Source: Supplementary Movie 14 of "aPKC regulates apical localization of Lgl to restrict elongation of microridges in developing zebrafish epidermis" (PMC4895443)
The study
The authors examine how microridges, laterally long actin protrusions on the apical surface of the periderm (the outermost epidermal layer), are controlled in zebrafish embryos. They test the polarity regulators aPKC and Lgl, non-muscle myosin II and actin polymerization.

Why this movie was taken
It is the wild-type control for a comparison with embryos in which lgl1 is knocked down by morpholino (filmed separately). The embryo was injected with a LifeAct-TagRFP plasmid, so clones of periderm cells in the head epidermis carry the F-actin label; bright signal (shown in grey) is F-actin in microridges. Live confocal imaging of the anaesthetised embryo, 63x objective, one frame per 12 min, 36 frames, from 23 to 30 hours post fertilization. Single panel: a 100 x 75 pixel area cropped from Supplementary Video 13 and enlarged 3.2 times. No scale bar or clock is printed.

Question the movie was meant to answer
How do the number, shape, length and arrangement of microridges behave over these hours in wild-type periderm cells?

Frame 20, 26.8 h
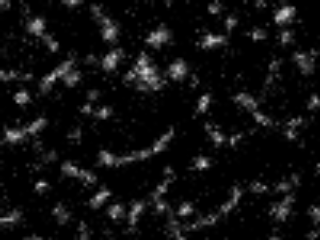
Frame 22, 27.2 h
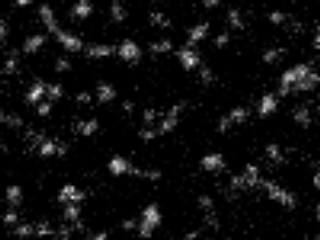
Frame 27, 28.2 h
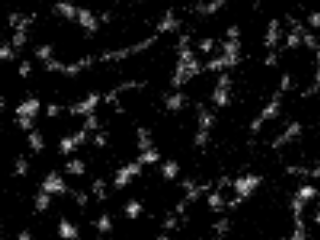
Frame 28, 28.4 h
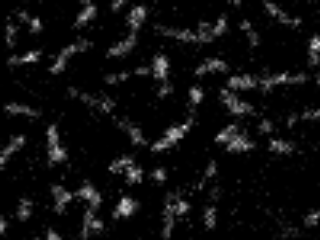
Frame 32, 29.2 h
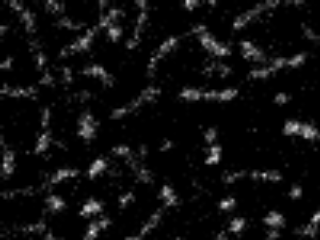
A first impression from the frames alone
The wild-type cell dismantles almost all its microridges at division, then rebuilds longer ones within about an hour. Seen: protrusions thin out at 27.6 h and fall to sparse dots at 27.8 h. Pegs return at 28.0 h, a long ridge is present at 28.2 h, and long smooth ridges fill much of the field at 28.6-28.8 h, beyond anything before division. The furrow itself lies outside this field and is known from the wider movie. Established: other zebrafish skin cells show the same order of dissolution, dots and ridges around cytokinesis. Inference: much of the apparent 23-30 h maturation in this control is a restart after division. That would confound a wild-type versus lgl1-knockdown comparison unless cells are matched for division. Division may also be a normal route to longer ridges, by resetting the apical cortex.

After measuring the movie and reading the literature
Dividing skin cell dissolves and regrows its ridges
The single wild-type fish skin cell followed in this control divides during filming, losing about two thirds of its surface ridge length and regrowing it within about half an hour, only slightly and briefly longer than before; the loss and regrowth at division were already published in 2015.

What could not be tested comes first: only one cell is seen to divide, there is no nuclear marker, and no set of cells can be aligned to furrow onset. That division makes ridges longer is therefore untested, and the one further case goes against it.

What is seen is clear. In the crop, ridge-labelled area falls from about 14% to 6% at frame 25 (27.8 h), total ridge length drops by two thirds, and both recover by frame 27. The parent recording shows the whole cell thinning, a bright furrow at frame 27, then two daughters. The neighbouring cell stays dense and sharp meanwhile, so focus and bleaching are excluded.

The claim of longer ridges is weak. Mean length in the crop rises from about 5.3 to 6.2 pixels, but only frames 28-30 stand clearly above the earlier range, the strictest threshold gives little, and at fixed threshold the longest single ridge came before division.

Three comparisons bear on cause. Ridges elsewhere in this cell were already lengthening before division. In Movie 3 the boxed cell more than doubles its ridge length with no dissolution in view, although it may have divided earlier. And the lower-left cell, which looks like a non-dividing control, dissolves its own ridges at the end of Movie 1 and has them back at frame 2 of Movie 13, regaining only its former length and then staying short. Its furrow is outside the field, so its division is inferred. In that one cell dissolution was not enough to lengthen ridges; it also did not lengthen with age, which counts against ageing as the whole answer.

The passages found in the paper do not mention the division. Figure 4a sets this field beside an lgl1 morphant field; by eye its 28 hpf panel matches frame 27, not frame 26, so the dissolved stage is absent and the 28-30 hpf panels show a daughter. I infer nothing about why. No furrow was seen in the 16 of 36 morphant frames viewed. The ridge-length distributions in Figures 1 and 4 come from fixed, stained embryos. Movie 1's last frame is Movie 13's first, though labelled an hour apart, so absolute ages are uncertain.

Loss before the furrow, return as dots and later lengthening were described in 2015 in six cells from three larvae and restated in 2020. What remains is a slight, brief overshoot in one cell and a caveat about one figure row. Many cells aligned to furrow onset, with apical area and division history known, would settle it.

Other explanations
The causes of the length rise are not mutually exclusive.
1. Division itself resets the cortex and lengthens ridges (about 20%). For: step right after the furrow, largest at f28-30; long ridges also in the lower daughter. Against: 1 cell only; 0 of 1 further dissolving cell lengthens; Movie 3 box lengthens without dissolving in view.
2. Ageing alone (about 30%). For: pre-division trend and Movie 3. Against: abrupt step; lower-left cell does not lengthen over the same hours.
3. Daughter rounding, tension or apical area (about 30%). For: long ridges run parallel to the daughters' edges. Untested: apical area and tension were not measured.
4. Segmentation or sampling artefact for the length rise (about 15-20%). For: weak at k=.45, only three frames clearly outside the earlier range. Against: significant at k=.25 and .35, and visible by eye.
5. Focus, bleaching, drift or splice for the loss (under 2%). Against: neighbour and borders stay constant.

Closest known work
Nearest: PMC4309568 (Lam et al. 2015; opened at the relevant passages). Microridges shorten, become sparse foci just before the furrow, reappear as dots during furrowing and gradually become longer after cytokinesis; 30 hpf zebrafish, 6 cells from 3 larvae, neighbours keeping their ridges. Same: organism, tissue, age, order. Differs: other F-actin reporter; the passages read do not compare final with pre-division length. Left as new: only a slight, brief length excess in one cell, and the caveat about one figure row.
PMC7535935 (2020; opened at keyword passages): states that ridges dissolve just before periderm division and reassemble at the end of cytokinesis, and uses this to study periplakin.
PMC4895443 (source; opened): lengthening from 27 hpf, division not mentioned.
PMC10238495, PMC6704121 (opened at division keywords only): nothing relevant found. A remembered paper on cortical contraction was not retrieved and is not used.

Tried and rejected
Focus loss, bleaching and repeated frames as the cause of the loss: rejected. First wide measure of the upper daughter included the furrow and was discarded; later wide regions may include the border after division, so their length-weighted values and maxima are not used. Lower-left cell as a never-divided control: rejected, because it dissolved its ridges at the end of Movie 1. Movie 15 morphant lengths fall over time (mean 5.09 to 4.29 px) but the signal is dim and noisy, so no comparison is drawn. Movie 3, other regions: the right-hand cell with a bright midbody-like spot at its edge does not lengthen over the movie (7.28 to 6.97 px), the centre cell rises 3.67 to 4.61 px; borders may contaminate both. Not possible here: aligning many cells to furrow onset, blocking mitosis, a nuclear marker, division-matched morphant cells. Figure panels were matched by eye only.

